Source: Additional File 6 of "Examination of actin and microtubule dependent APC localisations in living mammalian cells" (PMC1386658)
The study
The authors express the tumour suppressor protein APC, tagged with GFP, in cultured mammalian cells and film it live to find out where in the cell it lies and how it behaves. They also use shortened versions of the protein and drugs that disrupt the cytoskeleton.

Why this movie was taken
It is part of the basic description of full-length human APC, tagged at its N-terminus with EGFP, in transiently transfected COS-7 cells (a monkey kidney-derived line) 12–18 h or more after transfection. No drug treatment is mentioned. Cells with low expression were chosen. There is one panel and one marker, GFP-APC, shown in inverted grey: darker means more GFP signal. Widefield fluorescence, 63x oil lens, 37°C, one frame every 3 s; 60 frames, so about 3 min. No clock or scale bar is visible in the frames supplied.

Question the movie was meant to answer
How is GFP-APC distributed within this cell, does the labelled material change position over time, and if so, in what manner and how fast?

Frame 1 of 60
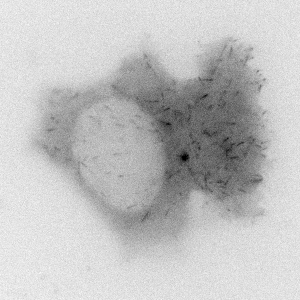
This COS-7 cell is expressing GFP-tagged APC, a large scaffold protein best known for promoting β-catenin destruction. In other work, APC also binds microtubules through its C-terminal region, binds the plus-end protein EB1, and can be carried by kinesin-2 through KAP3, often gathering at microtubule tips near the cell edge. The movie asks whether the labelled APC sits still, rides along microtubules or follows their growing ends, and how fast.

At the start, GFP-APC is split between a diffuse cytoplasmic pool and discrete assemblies. The large oval nucleus largely excludes the diffuse protein; the faint short streaks across it probably lie in cytoplasm above or below. Elsewhere APC forms short rods and dots, many of them in the broad lobe beside the nucleus and along its ragged outer margin, where several point outward. Such elongated shapes fit protein coating short stretches of microtubule, although microtubules are not labelled here.

One intense focus sits beside the nucleus, with hints of short spikes around it. This is probably the centrosome, the microtubule-organising centre, but an APC aggregate could look similar. A single frame cannot show movement, so transport, tip-tracking and static binding all remain possible.

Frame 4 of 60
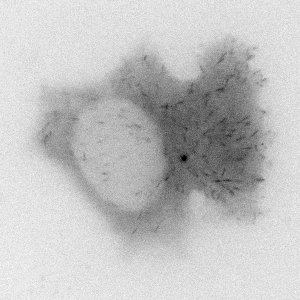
GFP-APC's rods are highly mobile: within 9 s their pattern across the broad lobe is almost entirely rearranged, while the nucleus and cell outline hardly change. The rods are therefore not fixed deposits. The clearest tracks are below the nucleus, where two rods advance frame by frame toward the lower cell margin, away from the juxtanuclear focus. If the nucleus is about 20 µm long, they cover roughly 3 µm, or about 0.3 µm/s. That is within the usual range for microtubule growth, so APC may be riding growing plus ends, but slow motor transport along microtubules would also fit.

The focus holds its place, and many rods in the lobe point roughly outward from it, which strengthens the centrosome reading without proving it. In the crowded lobe, most rods cannot be matched between 3 s frames, so movement and binding–unbinding may both contribute. At the lobe's outer margin, one strong rod stays throughout, suggesting that APC can linger there.

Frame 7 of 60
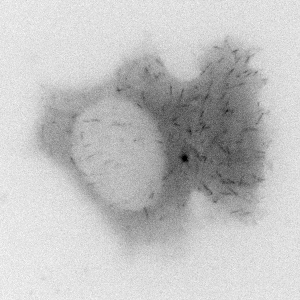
GFP-APC keeps streaming outward, and now a few rods in the crowded lobe can be followed as well. Two neighbouring rods above the juxtanuclear focus advance side by side toward the concave margin between the lobes, while another slides outward along the lower notch. On the same assumed nuclear length, they move about 0.3–0.4 µm/s, matching the earlier estimate. Each rod travels roughly along its own long axis, as expected if APC is tracking a microtubule, and I see no clear inward track.

Rods of roughly 1–2 µm resemble the comets that EB1 forms on growing plus ends in other cells. Plus-end tracking is therefore attractive, though outward kinesin-driven transport would look similar at this sampling.

Rods diverging on several sides of the stationary focus make the centrosome reading more likely. Many other rods still cannot be matched between frames, so APC binding and release probably contribute. The rod at the outer lower margin holds its place until about 15 s and then starts to weaken, so APC can linger at the cell edge, but not indefinitely.

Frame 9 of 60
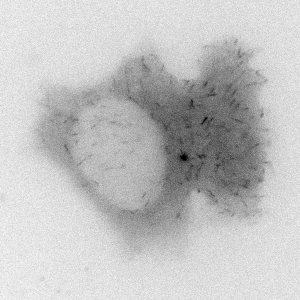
GFP-APC keeps moving outward, and its rods keep a compact length as they go. Above and to the outer side of the juxtanuclear focus, two parallel rods advance in step over the last 3 s. One rod reaches the concave margin between the lobes, and another moves down past the notch beside the nucleus. On the same assumed nuclear length, these cover about 0.25–0.4 µm/s, with no clear reversal.

No labelled trail persists behind them. If APC is tracking plus ends, it must release from the older lattice as new tip sites form; a transported cluster would also leave no trail.

One of the paired rods strengthens as it moves, perhaps by gathering APC, though a shift into focus could do the same. The row of rods in the lower outer lobe breaks up, so APC assemblies there turn over within seconds. The focus stays put with changing short spikes, consistent with microtubules leaving a centrosome.

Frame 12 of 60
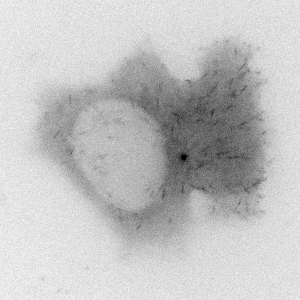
The juxtanuclear focus now appears to release APC. A short spike forms on its outer, upper side, and 3 s later that material lies just beyond it as a separate rod. This is what a microtubule growing out of a centrosome would show, although a rod crossing from another plane could mimic it.

On the outer side, APC lines up into a nearly straight row of rods that shifts toward the cell edge, ending as a thin chain several micrometres long. Successive tips on a microtubule bundle, or APC clusters strung along one microtubule, could each make this. The chain qualifies my earlier remark that no trail persists, and leaves lattice binding or motor transport open. A clear rod in the upper part of the lobe still moves outward at about 0.3 µm/s on the same assumed scale.

At the outer lower margin, where the long-lived rod had faded, fresh APC arrives and gathers again, so that stretch of edge is refilled rather than permanently loaded. The strong paired rods fade within 3 s, so that enrichment was brief. Streaks over the nucleus and rods in the middle lobe also fade, possibly through a focus shift.

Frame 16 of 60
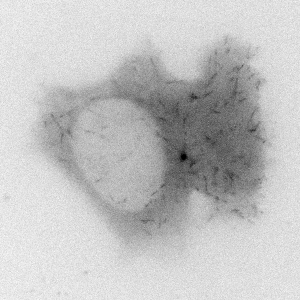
GFP-APC is still being released and re-gathered on a timescale of seconds. The chain that ran toward the outer edge shifts outward and breaks up over about 9–12 s while the focus stays bright, so it was a passing alignment rather than a lasting APC-coated microtubule. Brief APC binding along a microtubule shaft would still fit.

Below the chain, a fan of short rods appears on the focus's outer, lower side. One can be followed away from it at about 0.25 µm/s on the assumed scale. Spikes on the focus change side from frame to frame, as expected if a centrosome launches microtubules in many directions. A rod nearing the concave margin may move at 0.6 µm/s, but that match is uncertain.

At the outer edge, APC collects into a small branched cluster where several rods meet, probably as microtubule ends converge or pause there. Crossing rods also become clear on the far side of the nucleus, and rods return to the middle lobe; arriving APC or a focus shift could explain both.

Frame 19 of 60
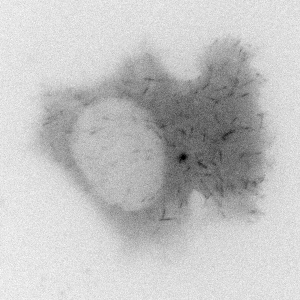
GFP-APC builds one of its strongest rods of the movie so far out in the lobe, well away from the juxtanuclear focus. Faint APC patches mid-lobe form a shallow V, which gives way to a single dense rod that advances along its own axis at about 0.35 µm/s on the assumed scale. Probably two tips converged, or one growing end gathered more APC; a motor-carried cluster remains possible.

Material beside the focus again moves outward at about 0.3 µm/s, then reshapes into a slanted rod, so that final match is less certain.

Below the nucleus, one rod slides sideways, parallel to the lower margin, and can be followed in every frame at about 0.4 µm/s. It ends nearly 2 µm closer to the focus than it began, so not all movement is radial. A microtubule curving around the nucleus would explain this; its speed matches the outward rods, so the same process probably drives both.

The branched edge cluster disperses within about 6 s, so APC's gathering there was brief.

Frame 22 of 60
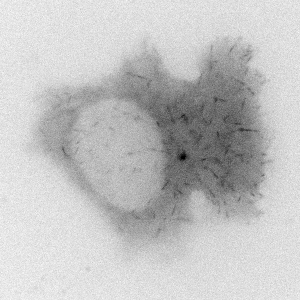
GFP-APC gives one of its clearest runs so far. The dense rod that formed out in the lobe keeps going for the full 9 s and approaches the outer margin, bending from a slanted path to a nearly level one. Its front averages about 0.5 µm/s on the assumed scale, somewhat above most earlier estimates, while its densest part covers less ground. The curved path suggests that APC is following a bent microtubule.

The rod also changes shape: its dense part leads at first, but by the end most of the APC sits at the rear, with a thin extension ahead. A plus-end comet should normally be densest near its tip, so motor-driven clusters strung along a microtubule, or two overlapping tips, remain plausible.

The sideways rod below the nucleus also keeps going, covering roughly another 3 µm along the lower margin toward the notch. A single track this long and steady favours one curved microtubule over chance matches between rods.

Between the focus and the lower notch, APC forms a broken chain running outward, then scatters within about 3 s. A rod also travels along the nucleus's far edge at perhaps 0.25 µm/s, so the movement is not confined to the broad lobe. The focus stays fixed.

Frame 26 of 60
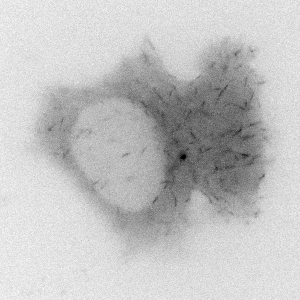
GFP-APC keeps delivering short rods to the cell edge, where they seem to end. The long rod from the last note loses its thin front extension within 3 s. A compact rod in the same area then moves into the outer margin at about 0.3 µm/s on the assumed scale and fades, which favours two overlapping tips over one odd-shaped comet. Another rod advances toward the concave margin, perhaps slowing from 0.35 to 0.2 µm/s, and is no longer distinct there 3 s later. A growing microtubule that stalls at the cortex should lose its tip-bound APC this way, though a motor cluster could also disperse on arrival.

Above the juxtanuclear focus, a tight APC knot persists for about 6 s, splits into separate rods and disappears, probably as crossing microtubule ends part. One fragment may shift toward the focus, but its changed tilt makes that match unsafe. The focus stays put, while a rod just outside it moves outward at roughly 0.3 µm/s.

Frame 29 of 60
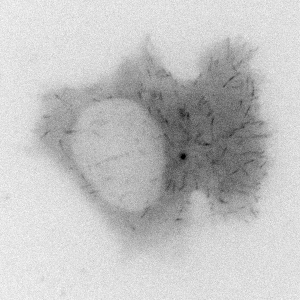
GFP-APC now forms longer alignments toward the cell edge, and these last longer than before. In the outer lobe, a slanted row 5–6 µm long on the assumed scale holds its line for about 6 s while its front reaches the margin; a thinner parallel line below it does the same. APC may briefly coat microtubule shafts, or successive tips or clusters may share a track. A broken row of dashes also appears across the nuclear area, suggesting APC along a microtubule above or below it.

The juxtanuclear focus takes part as well: within 3 s, APC draws into a narrow line about 5 µm long from the focus to the nuclear margin below it, then loosens again. Microtubules leaving a centrosome along the nucleus would show this.

In the upper lobe, a rod lengthens from roughly 2.5 to almost 4 µm. Its front advances at 0.3–0.4 µm/s while its rear lags, as expected if APC releases slowly behind a growing tip, though overlapping rods could mimic this.

Below the nucleus, another rod moves away from the fixed focus at about 0.35 µm/s, keeping its outward direction. APC also gathers into a new knot above the focus.

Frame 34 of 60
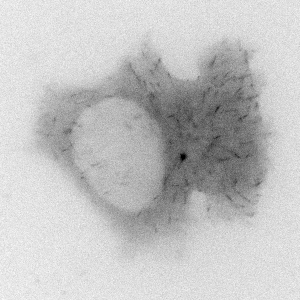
GFP-APC again marks a path running directly from the juxtanuclear focus, as it did some 20 s earlier. In the last 3–6 s, a rod beside the nucleus advances along the nuclear margin, and a thin, broken line about 5 µm long on the assumed scale now links it back to the focus. This strengthens the centrosome reading, with APC probably lying along one microtubule or a small bundle behind the moving rod.

On the focus's outer side, APC travels in a slender rod whose dense part advances for 6 s at about 0.35 µm/s, leaving a fainter tail behind. That fits a growing plus end shedding APC with a delay, though motor transport remains possible. The long rod in the upper lobe extends further, then breaks up.

The slanted outer row and the knot above the focus disperse within 3–6 s. Dashes across the nuclear area last about 9 s, with a rod reaching its far edge, so some alignments outlive others. APC also forms a long streak in the middle lobe, aligned toward its margin.

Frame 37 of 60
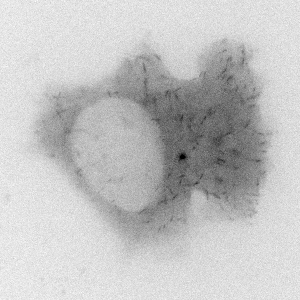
GFP-APC keeps its outward traffic going by building and dismantling rods on the same paths. In the mid-lobe, one rod gathers APC for about 6 s, peaks as a dense rod nearly 3 µm long on the assumed scale, then thins within 3 s. Its front keeps advancing at about 0.25 µm/s, leaving a diffuse patch behind. That suggests APC loading and release on a growing end can change without stopping growth, though a focus shift could exaggerate the thinning.

The line that joined the focus to the nuclear margin clears near the focus within 3 s, but its leading part travels on along the nuclear rim at about 0.4 µm/s. The alignment was therefore a moving one: APC leaves the older part of the path while its front continues, as expected behind a growing tip. Another broken line curves above the lower notch for about 3–6 s before fragmenting; its microtubules probably bend around the indentation. A new alignment about 5–6 µm long appears in the middle lobe.

At the outer margin, a rod condenses into a spot, then disperses, again consistent with brief capture. The focus stays put as its short spikes nearly vanish and return, and a row of APC dots now points outward from it.

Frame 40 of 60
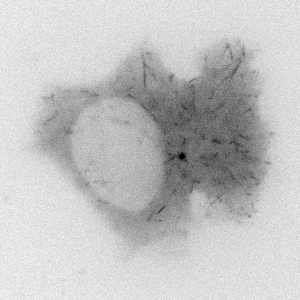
GFP-APC now gathers for longer along shared paths, especially where they reach the cell edge. In the middle lobe, the long alignment persists through all 9 s: its front reaches the margin and barely advances, while its rear follows at about 0.2 µm/s on the assumed scale. Microtubule tips stalling at the cortex, with APC still behind them, would do this. In the upper lobe, a faint line condenses over 6 s into a streak about 6 µm long, probably by APC loading along a bundle.

A rod reaches the concave margin at roughly 0.4 µm/s, then tilts along it, as if its microtubule bends there. APC also lines the nuclear rim for about 6 s.

The focus grows a dense spike toward the nucleus, which splits into thinner branches as another rod appears above it, again centrosome-like. Below the nucleus, two APC spots become two parallel rods, one ahead of the other, each moving about 1 µm outward in 3 s (0.3–0.35 µm/s). Two microtubules probably grow side by side there; the speed needs no fast motor.

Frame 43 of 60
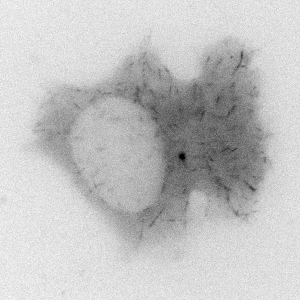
GFP-APC spends this interval concentrating near the ends of its tracks and clearing from behind. In the upper lobe, the long streak loses its rear while its front, already near the margin, hardly moves; the densest APC shifts outward at about 0.2 µm/s on the assumed scale. This looks like microtubule ends slowing at the cortex while APC leaves the shafts behind. The middle-lobe alignment instead fades in place to a faint dotted line, probably by release.

Below the nucleus, the two parallel rods keep their order as both advance toward the lower margin, the rear one at about 0.35 µm/s while drawing out into a longer, thinner line. Such steady, shared progress fits two growing microtubules. In the lower outer lobe, another rod strengthens over 6 s while moving toward the edge at about 0.2 µm/s, and broken rods beyond the notch trace a curved path to the margin.

The fixed focus loses its nucleus-facing spike within 3 s and is nearly round by the end, so APC on its emerging tracks is short-lived while its core store persists.

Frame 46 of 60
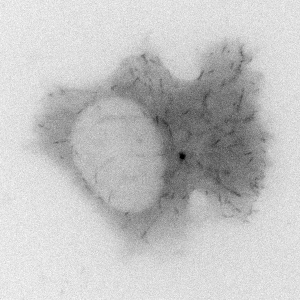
GFP-APC keeps moving outward, with rods changing shape as they near the edge. In the upper outer lobe, one rod stays traceable for all 9 s: it lengthens and turns more upright as its front slows from about 0.4 to 0.25 µm/s on the assumed scale. This fits a growing microtubule end bending and slowing as it approaches the margin. A rod at the concave margin again aligns along it.

Above the lower notch, APC holds a shared track for at least 6 s, its row advancing at roughly 0.3 µm/s. Closer to the edge, a dense rod barely advances and disperses, consistent with arrival and release.

Between the focus and the nucleus, a new rod extends away from the focus and curves along the nuclear rim. Thin arcs several micrometres long also emerge across the nuclear area, probably APC sparsely coating microtubules passing over or under it, although a focus shift revealing nuclear folds could look similar. The focus itself stays put.

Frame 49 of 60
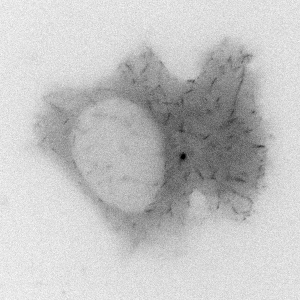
GFP-APC again lines up several rods on one path, this time into the longest alignment so far. In the upper outer lobe, separate rods join within 9 s into a thin, slightly curved line about 10 µm long on the assumed scale, its front near the margin. Successive tips on a shared bundle, sparse shaft binding or motor-carried clusters could each produce it.

A clearer run passes below the concave margin: one rod stays traceable throughout, heading into the upper lobe at about 0.3 µm/s. Outward and below the fixed focus, another advances at roughly 0.3 µm/s over the last 3 s.

At the outer margin, a faint rod sharpens as it reaches the edge, while APC in the lower outer lobe outlines a small loop, probably on microtubule ends bending along the cortex.

The arcs over the nucleus part ways. The lower ones fade within seconds, which favours transient APC on microtubules. An upper one stays near the same level while its shape changes, so a nuclear fold or longer-lived APC on a microtubule remains possible there.

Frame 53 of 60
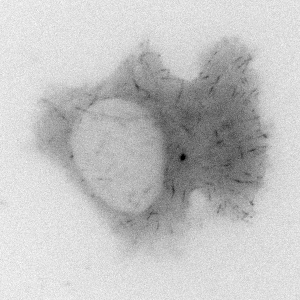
GFP-APC shows both ends of its cycle here: running outward, then slowing and dispersing at the cell edge. At the outer margin, one rod creeps forward at less than 0.2 µm/s on the assumed scale, shortens and is nearly gone after 12 s. Microtubule tips stalling at the cortex would shed APC this way, though a docked motor cluster could also disperse.

Moving rods persist elsewhere. In the lower outer lobe, one probably advances for 6 s at about 0.4 µm/s. Between nucleus and notch, another appears, strengthens and moves away from the fixed focus at 0.2–0.3 µm/s.

The 10 µm alignment in the upper lobe breaks into dots and short rods within about 6 s, and the lower loop also disperses, so APC occupied those paths only briefly.

The arc across the upper nucleus stays in place for 12 s and sharpens, which fits a fold or longer-lived APC on a microtubule.

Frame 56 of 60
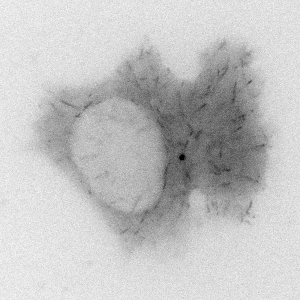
GFP-APC now marks a long path hugging the nucleus. A line appears on the nuclear rim just below the juxtanuclear focus and lengthens over 6 s to roughly 5 µm on the assumed scale, its front advancing away from the focus at perhaps 0.3 µm/s. This fits a microtubule growing around the nucleus with APC lingering behind its tip, although APC loading onto an existing microtubule could contribute.

Above the focus, a rod seems to slide obliquely past rather than away from it, ending slightly nearer, so some tracks are probably not radial. By the last frame, a short spike leaves the focus on that side.

In the upper lobe, another rod's front advances at about 0.4 µm/s. At the outer margin, a new rod arrives at roughly 0.3 µm/s and stalls at the spot where the previous one dispersed, while a rod lower down barely moves for 9 s. Successive microtubule ends probably stop at the same piece of cortex.

The arc across the upper nucleus fades within 9 s, just as the nearby nuclear outline softens. A focus shift could explain both, so the movie does not decide between a nuclear fold and transient APC on a microtubule.

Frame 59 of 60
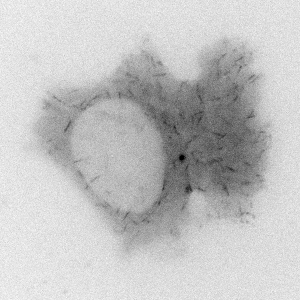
GFP-APC ends much as it began, with short-lived rods moving outward from a fixed juxtanuclear store and stopping at the cell edge. The clearest rod stays traceable for all 9 s: it crosses the outer lobe at roughly 0.3–0.5 µm/s on the assumed scale, then slows to about 0.2 µm/s and splays as it meets the margin. This fits a growing microtubule end meeting the cortex, perhaps joined there by a second. Higher on the margin, one rod stalls as another draws up beside it.

Below the focus, APC creeps toward the notch at about 0.25 µm/s and condenses at its tip, where a thin line now points back to the focus; microtubule ends probably converge there. The line along the nuclear rim stays occupied: its front moves on around the nucleus at about 0.4 µm/s while the rest thins into dashes, again as if APC lingers behind a growing end.

The focus loses its spike, then a broken, curved chain forms on its outer side. Outward, microtubule-like movement is therefore well supported, but without a microtubule or EB1 label, tip-tracking remains favoured over motor transport rather than proven.

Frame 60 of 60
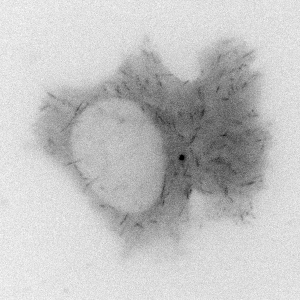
GFP-APC repeats its cycle in this last 3 s: fresh assembly and outward movement inside the cell, loss at the edge. Beside the fixed focus, on its upper outer side, a faint rod strengthens and shifts away by about 1 µm on the assumed scale (0.3–0.4 µm/s). Two rods beyond the nucleus move toward the far margin at about 0.3 µm/s, so outward traffic extends to the far side of the cell.

Two rod groups at the outer margin shrink to a faint dash and a dot, supporting brief capture followed by release, although a focus shift could contribute. The cluster at the notch instead stretches along the margin, as if its microtubule ends bend there. APC still lines the nuclear rim, as it has for about 18 s, so this path outlasts most others, probably because a microtubule or bundle persists there.

APC is thus both stored and mobile: the focus endures for 3 min, while rods last seconds. Labelling EB1 or microtubules alongside would test tip-tracking against kinesin transport.

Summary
GFP-APC is divided between a diffuse cytoplasmic pool, a persistent juxtanuclear focus (probably the centrosome) and short rods that form, move outward and disperse within seconds. The rods probably mark growing microtubule ends, where APC would bind near the tip and release behind it, as full-length APC does in other cells (PMC4895226); no microtubule label confirms this here. From 0 to 9 s the rod pattern rearranges almost completely while nucleus and cell outline barely change. By 33 s APC appears to leave the focus as a spike that becomes a separate rod. Between about 39 and 66 s one rod slides some 9 µm along the lower margin, and from 54 to 63 s a dense rod runs toward the outer margin on a bending path. From about 78 s longer alignments appear, including lines from the focus to the nuclear margin at 78 and 99 s and one about 10 µm long at 144 s, which breaks up within about 6 s. Rods slow, bend or disperse at the margin, notably at 144–156 s. At 177 s the focus remains and outward traffic continues, so APC stays in steady turnover.

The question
GFP-APC is cytoplasmic, largely excluded from the nucleus, and concentrated in one stable focus and many rods, densest in the broad lobe and its edge. The rods move outward on every side of the focus, including beyond the nucleus, at a typical 0.3 µm/s (most 0.2–0.5), assuming a 20 µm nucleus. Tracks toward the focus are no more frequent than chance matches, although a sideways run below the nucleus is clear. Frames 1–4, 14–23, 39–43 and 53–60 show good runs. The movie clearly answers distribution and movement, but speed only partly, because scale is assumed, sampling is 3 s and only traceable rods were measured. It cannot separate plus-end tracking, favoured here, from slow kinesin transport. Fast transport is unlikely: puncta that the authors attribute to motors in a companion movie move at about 2 µm/s.

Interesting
1. The focus keeps its APC while its spikes change within seconds, and drifts only about 0.4 µm on the assumed scale. A short N-terminal APC fragment marks a similar focus in a companion movie, which the authors call the centrosome, but forms puncta rather than moving rods; the rods therefore probably need the missing part of APC. In HeLa cells most centrosomal APC exchanges within seconds (PMC4880864), so this store may be in rapid turnover. Pericentrin or γ-tubulin staining would test identity, and photobleaching would test exchange.

2. APC slows and disperses at an edge that hardly moves over 3 min, and a second rod stalls at 156–165 s where an earlier one dispersed. Another cell in the study holds dense APC clusters at its corners throughout its movie; this cell builds none that lasts. Microtubule ends may pause or shrink at the edge, losing APC, or motor clusters may unload. Stalling is well supported, though focus shifts could exaggerate loss; the cause is uncertain. Faster two-colour imaging with EB1 and tubulin, ideally in TIRF, would distinguish these.

3. APC sometimes forms lines 5–10 µm long, and the nuclear-rim path is reused, with outward runs at about 57–84, 96–111 and 159–177 s. Some microtubules may be stable or bundled and repeatedly loaded with APC, or new ones may follow old tracks. Reuse is clear, but its cause is uncertain, since overlapping tips or overexpression could explain the lines. Acetylated-tubulin staining of the same cell and endogenously tagged APC would help.

